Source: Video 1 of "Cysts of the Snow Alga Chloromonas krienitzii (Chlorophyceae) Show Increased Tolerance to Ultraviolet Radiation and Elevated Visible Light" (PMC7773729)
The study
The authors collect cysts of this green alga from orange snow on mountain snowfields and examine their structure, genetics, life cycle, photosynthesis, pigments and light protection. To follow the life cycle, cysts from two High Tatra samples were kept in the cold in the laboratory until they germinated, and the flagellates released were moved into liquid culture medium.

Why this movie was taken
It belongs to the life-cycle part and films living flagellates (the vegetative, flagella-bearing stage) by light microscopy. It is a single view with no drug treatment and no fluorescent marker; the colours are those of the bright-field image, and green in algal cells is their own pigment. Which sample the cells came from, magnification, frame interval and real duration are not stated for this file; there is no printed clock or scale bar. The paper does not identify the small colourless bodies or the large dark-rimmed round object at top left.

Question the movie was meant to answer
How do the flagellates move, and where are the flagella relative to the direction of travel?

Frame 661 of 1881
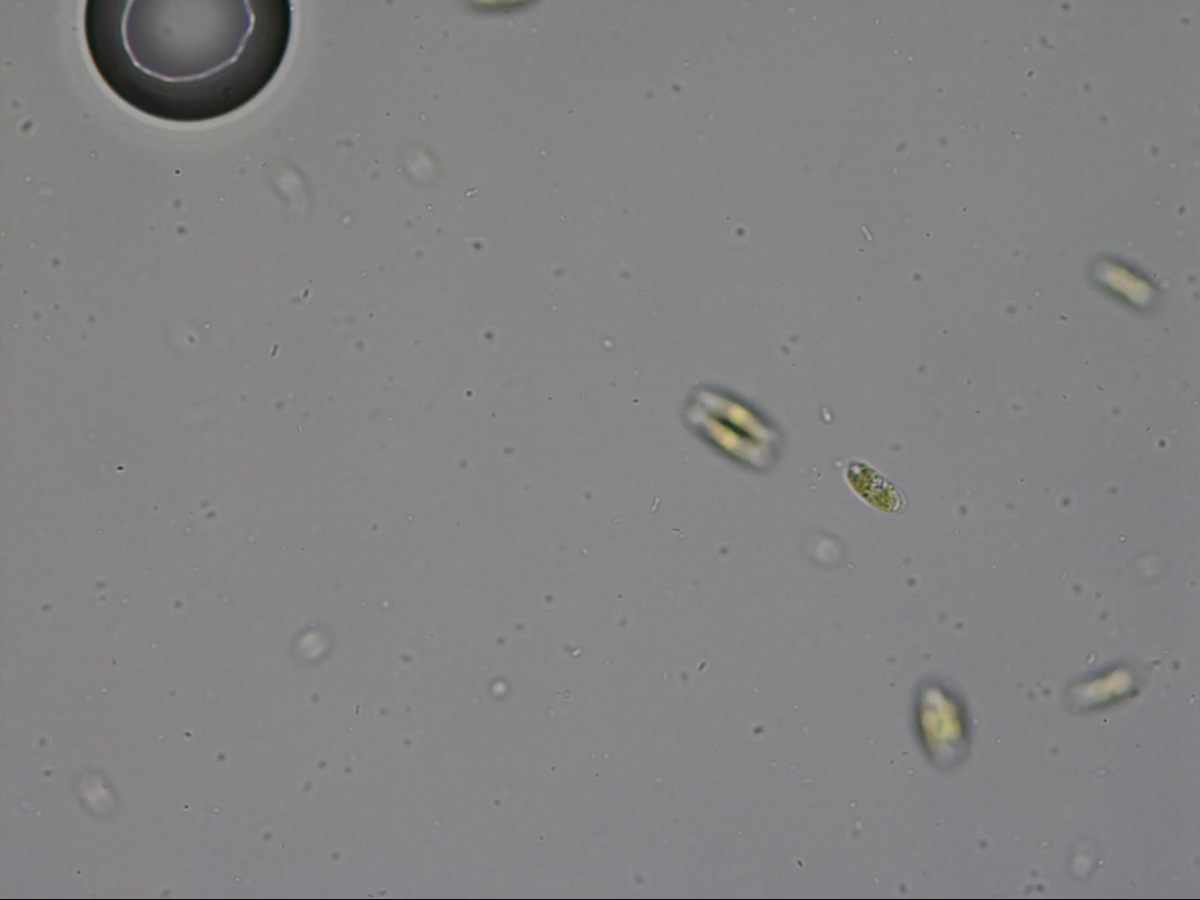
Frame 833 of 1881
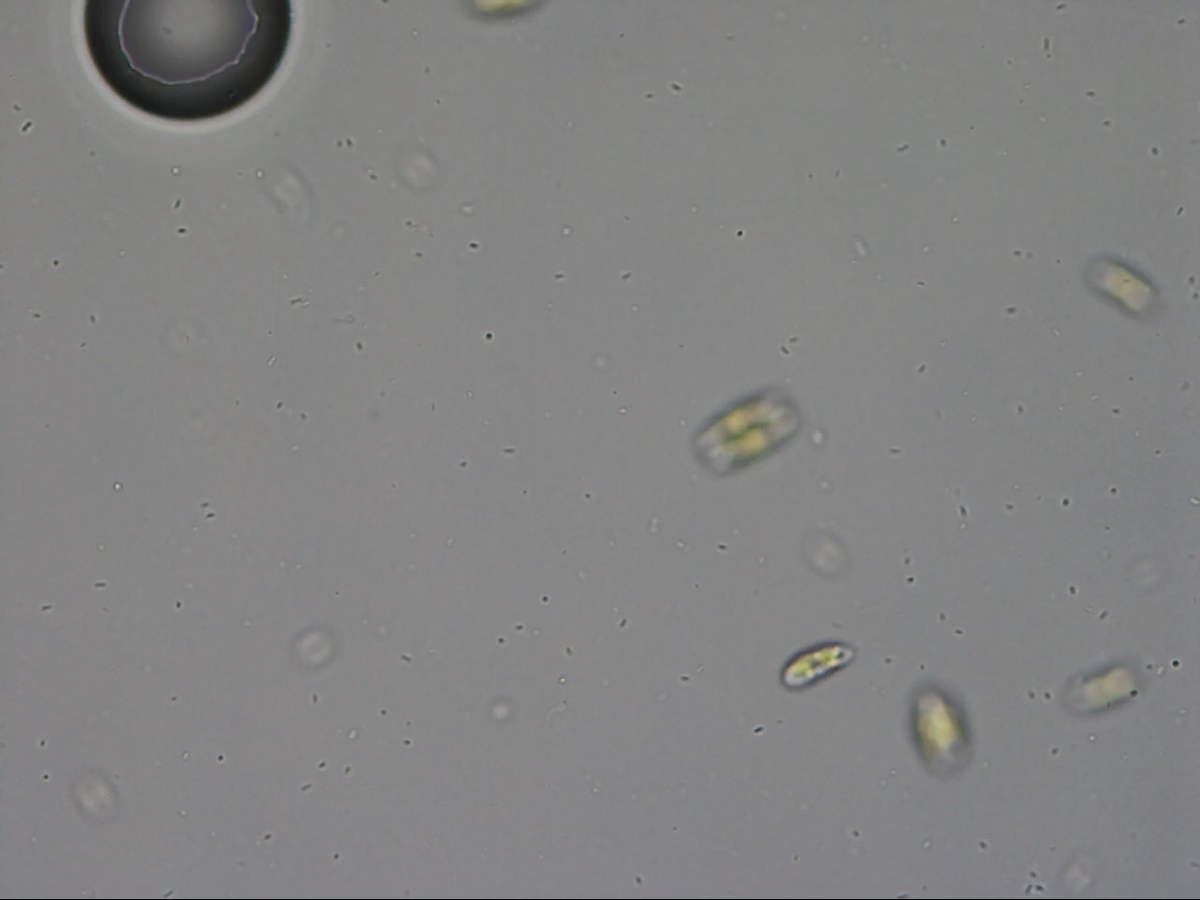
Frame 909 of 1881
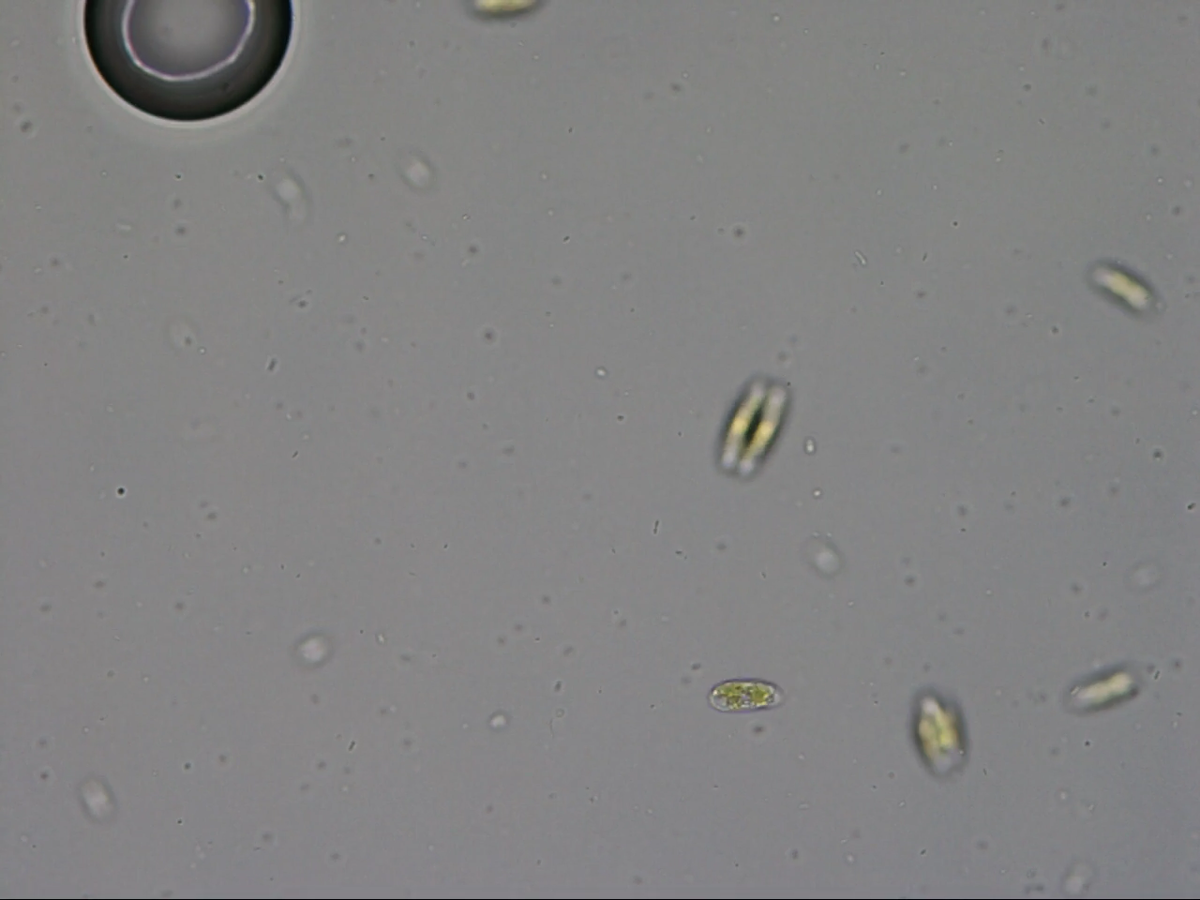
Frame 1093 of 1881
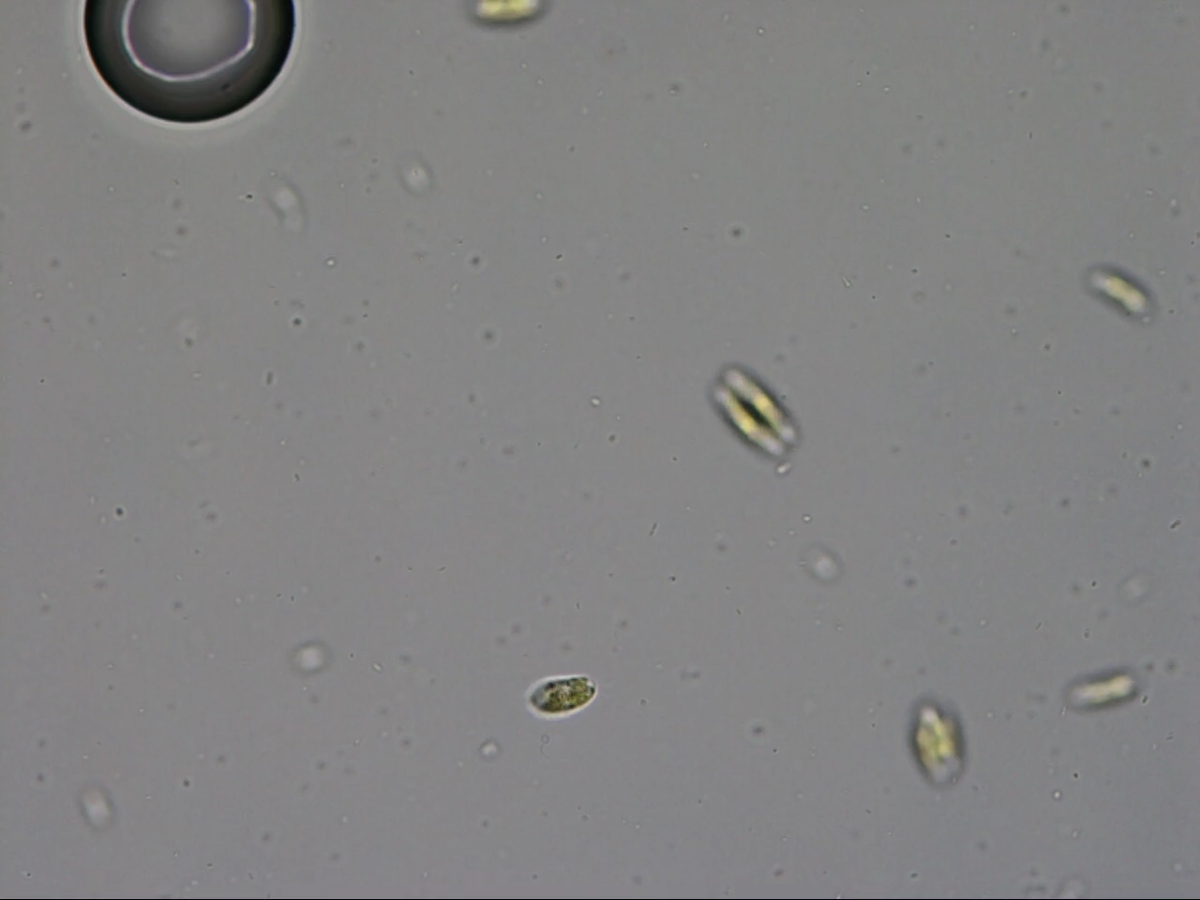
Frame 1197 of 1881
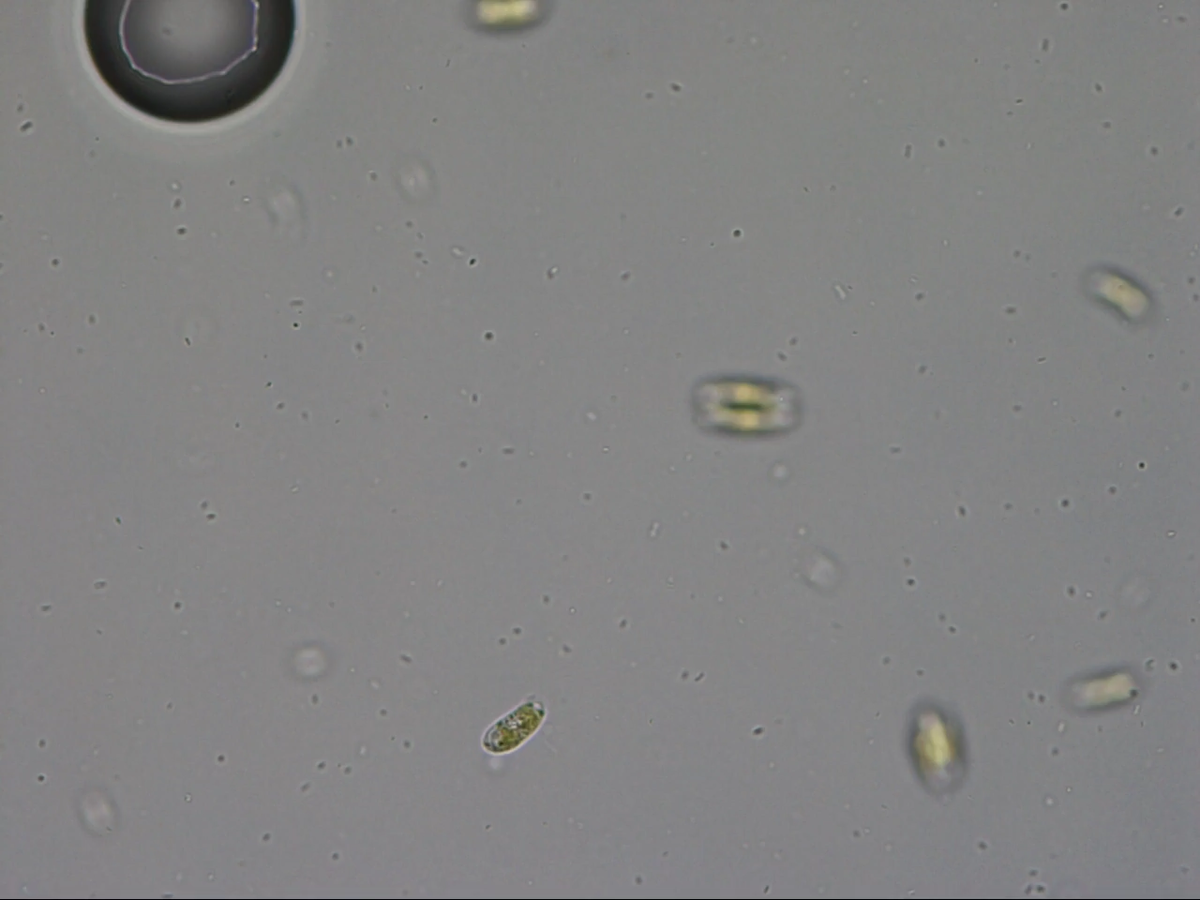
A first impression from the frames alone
Sustained swimming with the flagella behind, over many body lengths. Seen: the rounded, clear-capped pole leads throughout. Fine threads leave the narrower trailing pole on several occasions, two of them diverging near frames 949-973 and 1297-1317, and none is seen in front. Established: in Chlamydomonas, flagella-behind swimming with a symmetric waveform is normally brief. Inference: this cell either holds a long-lived reverse mode or belongs to a species that habitually pushes. No flagella-first episode is seen to compare it with, so this may not be an escape response.

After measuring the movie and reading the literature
Snow alga swims with its flagella behind
The one free-swimming snow-alga cell in this movie travels about ten body lengths with its blunt end in front and its two flagella trailing, which is what the source paper already says the movie shows.

First, what could not be tested: whether most cells of this species swim this way, what their flagella do during a beat, and whether lamp, warmth or confinement cause it. The movie has one free swimmer, one condition and about eighty distinct images.

Most swimming green algae with two flagella pull themselves along, flagella in front. This cell does the opposite. While in focus, its blunt clear-capped pole leads in 29 of 29 measurable steps, over 701 pixels or about ten body lengths, and it leaves the field with the narrow pole last. The path curves and the body turns with it; objects that do not swim shift by at most about 25 pixels.

The flagella are fine and often out of focus. Body-aligned pictures show a pair from the rear pole at frames 949, 977, 1053 and 1297. To check this I shuffled 26 rear and 26 front pole patches and scored them before decoding: nine definite threads, all rear; seventeen with the probable ones, all rear. The scoring was not wholly blind, since I had seen some of the frames. A best-path detector agreed, 21 of 28, p=0.004. Three earlier detectors did not (15 of 32; halo-dominated; 18 of 28), so that p value is generous.

Before frame 661 the cell is blurred. My first tracker suggested that it reversed against its own body near frames 341-397. A cleaner outline removed this: 27 of 27 steps keep one sign, and the frames show a smooth turn. That outline fails on the in-focus part (13 of 28), where the first tracker is used. So no switch of swimming direction is seen from the first frame to exit, although the poles themselves are not resolved early on.

The source paper already reports this. It calls the flagellates 'backward'-swimmers with flagella in the rear and cites this video; the supplement says the same. Figure 6 draws the two flagella without a direction, and the picture of Supplementary Figure 2 could not be opened. The first reader's second option, a species that habitually pushes, is the authors' own claim.

Mechanism is open. In Chlamydomonas reverse swimming is transient and stimulus-driven, and lasting only in backwards-only mutants. Loose curled threads nearby might be shed flagella and hint at stress, but that is inference. My searches found no other account of backward swimming in snow Chloromonas, which shows the limits of the search. What remains new is a count and a path length for one cell. Interest is low.

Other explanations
1. Prolonged stress reversal (light, warmth, confinement). For: reverse swimming with a symmetric waveform is a transient Chlamydomonas response to such stimuli; curled loose threads nearby may be shed flagella (identity inferred). Against: no switch from first frame to exit and the authors generalise it. But the movie has no flagella-first episode or gentler condition, so it cannot exclude this. About 0.25.
2. Threads are mucus or debris, or flagella are swept back while pulling. Against: a pair from one pole, travelling with the cell, 0 of 26 front patches with a thread. Waveform not seen. About 0.03.
3. Drift. Against: at most about 25 px against 571 px, and displacement follows the turning axis. Below 0.01.
4. Repeated frames. Present but do not change direction. Below 0.01.

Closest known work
PMC7773729 (opened): same movie, same conclusion. Left as new: only the count and path length, and the check for reversal.
PMC11621555 (opened by keyword): Chlamydomonas reverses with a transient symmetric waveform after light, mechanical or thermal stimuli; brief, another species.
PMC11151096 (opened by keyword): mbo1 and mbo2 mutants of Chlamydomonas move backwards only, symmetric waveform; lasting, but mutational.
PMC10946730 (opened by keyword): Chloromonas kaweckae, two anterior flagella; swimming direction not in the passages. PMC6843554 and PMC7232433: no match for the backward or swimming terms.
PMC7449499, PMC5865719, PMC6345437: seen in searches only, not opened.

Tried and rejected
Three thread detectors failed to separate front from rear; the fourth did, and a shuffled visual score agreed. An apparent reversal near frames 341-397 was a fitting error. A first attempt at these reruns crashed and gave nothing. Loose curled threads stay put while the cell leaves, so they are not its working flagella. The central doublet's end threads give no travel direction because it turns in place.

